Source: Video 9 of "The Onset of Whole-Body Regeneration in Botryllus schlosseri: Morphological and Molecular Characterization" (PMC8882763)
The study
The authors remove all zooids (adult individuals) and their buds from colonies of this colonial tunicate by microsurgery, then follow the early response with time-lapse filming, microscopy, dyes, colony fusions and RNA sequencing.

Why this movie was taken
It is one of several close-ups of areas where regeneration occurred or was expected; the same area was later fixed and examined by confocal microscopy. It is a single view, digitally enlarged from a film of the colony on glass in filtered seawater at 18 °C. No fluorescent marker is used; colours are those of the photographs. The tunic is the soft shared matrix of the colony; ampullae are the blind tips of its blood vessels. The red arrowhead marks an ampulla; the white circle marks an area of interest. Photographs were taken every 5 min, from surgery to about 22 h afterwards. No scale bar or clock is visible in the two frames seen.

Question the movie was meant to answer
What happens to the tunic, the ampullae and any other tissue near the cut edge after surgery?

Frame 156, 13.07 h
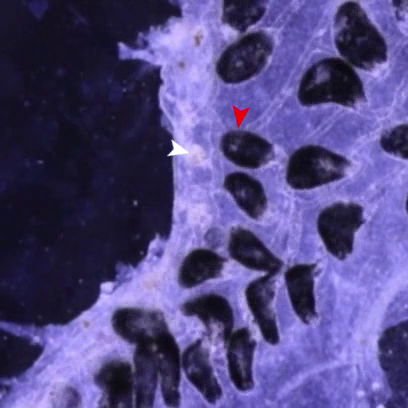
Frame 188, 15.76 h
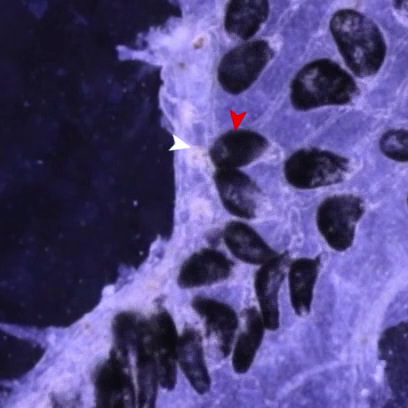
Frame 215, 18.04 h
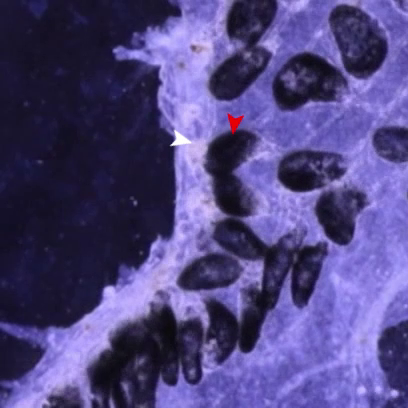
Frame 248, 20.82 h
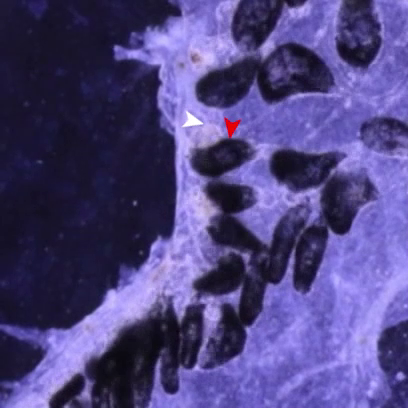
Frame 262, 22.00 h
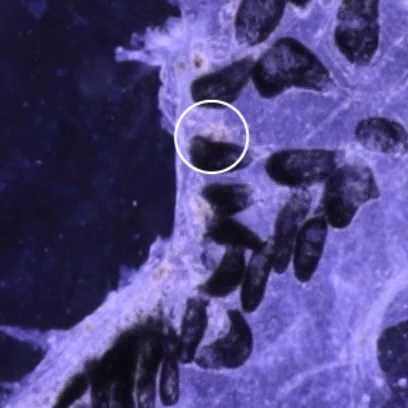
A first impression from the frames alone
Two neighbouring ampullae advance after tunic retraction stops, and each ends with its tip on a pale patch. Seen: the margin is nearly still after about 13 h, yet from about 14 h both ampullae extend wound-facing ends. They touch, part at about 20.5 h, and each ends with its tip beside one of two pale patches that were there hours earlier. Known: ampullae are contractile and vessels regrow along B. schlosseri wounds. Inference: the patches could be local targets that attract or anchor ampullar tips, or the vessel ends to which these ampullae were always connected, so that shortening links draw them there. Passive tunic drag alone does not explain advance beside a still edge.

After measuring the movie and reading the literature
Vessel tips and leftover tissue meet at wound
After surgery on a colonial sea squirt, blind blood-vessel tips move through still surrounding jelly towards the cut edge while pale tissue scraps move inwards, and one film cannot tell whether the scraps attract the tips.

The decisive test of attraction, many leftovers or removal of one, cannot be run on this film: it holds two patches. The census I could run came out mixed.

What is seen is clear. After about 13 h the cut margin is nearly still, and tracked tunic near the ampullae moves under 1 px from frame 172 to 259, while the same method recovers a 10 px shift during earlier retraction. In that period both named ampullae advance, by 25 and 18 px. Passive drag is therefore unlikely late on, with the caveat that only well-tracked points count.

The first reader's picture of tips growing to fixed targets needs correcting. The marked ampulla shifts bodily, its rear following its front. Both patches move inward, by 22 and 32 px between frames 34 and 204, while the marked front has no net advance over that time. Finally the marked tip lies about 25 px beyond its patch, which sits on its flank. Only the lower ampulla, 1 of 2, ends with its tip on a patch, in a notch shared with a third ampulla.

Is the advance tied to the patches? Of 13 ampullae followed, 7 came closer to the edge, 3 stayed and 3 receded. Two interior ampullae far from the patches advanced as much or more, which speaks against a need for a patch. But in the front row the 4 of 7 that advanced are those beside the patches, and the lower tip curves towards patch 2, which speaks for one. Of three headings measured, two fit the margin better and one the patch. Cause is untested.

The paper already tells the main story. Figure 2R-U labels patch 1 as leftover tissue and the marked ampulla as fusing with it, with epithelial continuity in one specimen. Figure 8 draws fragments migrating and fusing. The Discussion suggests that C3 may orient ampullae towards leftovers, and that vessel tips may sprout towards them. Nourizadeh et al. describe leftover buds migrating to vessels, and vessels regressing then re-extending.

The vessel-end alternative is weak, since both ampullae have stalks on the colony side, though a small vessel lies near patch 2 early. By eye, leftovers end against vasculature in 3 of 3 other close-ups, but with an ampulla beside them in at most one.

What is left as new is small: a second pale patch, unmarked in the figure and probably another leftover (inference), and measurements showing that patch and ampulla both move. The best reading is vascular remodelling plus migrating leftovers; attraction remains possible.

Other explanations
(a) Local attraction of ampullae by leftovers (about 35% as a real contribution). For: front-row advance is concentrated beside the patches, 4 of 7; lower-tip heading; the authors propose it. Against: 2 distant ampullae advance as far or farther; 2 of 3 focal headings fit the margin better; the marked tip overshoots. The needed tests (many patches, or removal of one) cannot be run here.
(b) The patches are vessel ends already joined to these ampullae, drawn in by shortening (about 7%). For: a thin vessel and loop lie beside patch 2 in f3-34. Against: both ampullae taper into stalks on the colony side; patch 1 is a compact body from the first frames, labelled leftover in the paper.
(c) Passive tunic drag after 14 h: not supported by 19 tracked points near the ampullae, about 3%; it does contribute to patch motion before 13 h.
(d) Camera drift, splices or overlays: rejected; drawn arrowheads were masked.

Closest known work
Nearest is the source, PMC8882763 (opened in part): same movie, same meeting of leftover and ampulla at patch 1, same attraction proposal. Left as new: an unmarked second patch, and measurements in one field. PMC8675491 (Nourizadeh et al. 2021, opened in part): leftover secondary buds migrate through the tunic and merge with the vasculature; vessels regress then re-extend over about 24 h; in passages read, no tip headings against tunic. PMC4173039 (opened in part): vessels and ampullae sprout along cut edges after vessel ablation; zooids present. PMC3988187: search abstract only.

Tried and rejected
My first statement that advance towards the wound is general was narrowed after the all-ampulla census: 7 of 13 nearer, 3 unchanged, 3 farther. Other objects in that census merge or change identity and were dropped by eye. Dense optical flow for f172-260 was too noisy and was replaced by forward-backward template tracking with an early-retraction positive control. My claim that the upper ampulla lengthens was withdrawn because two measurements disagree. The patch detector jumps several pixels in some frames (e.g. f145) and is less reliable near the drawn circle.

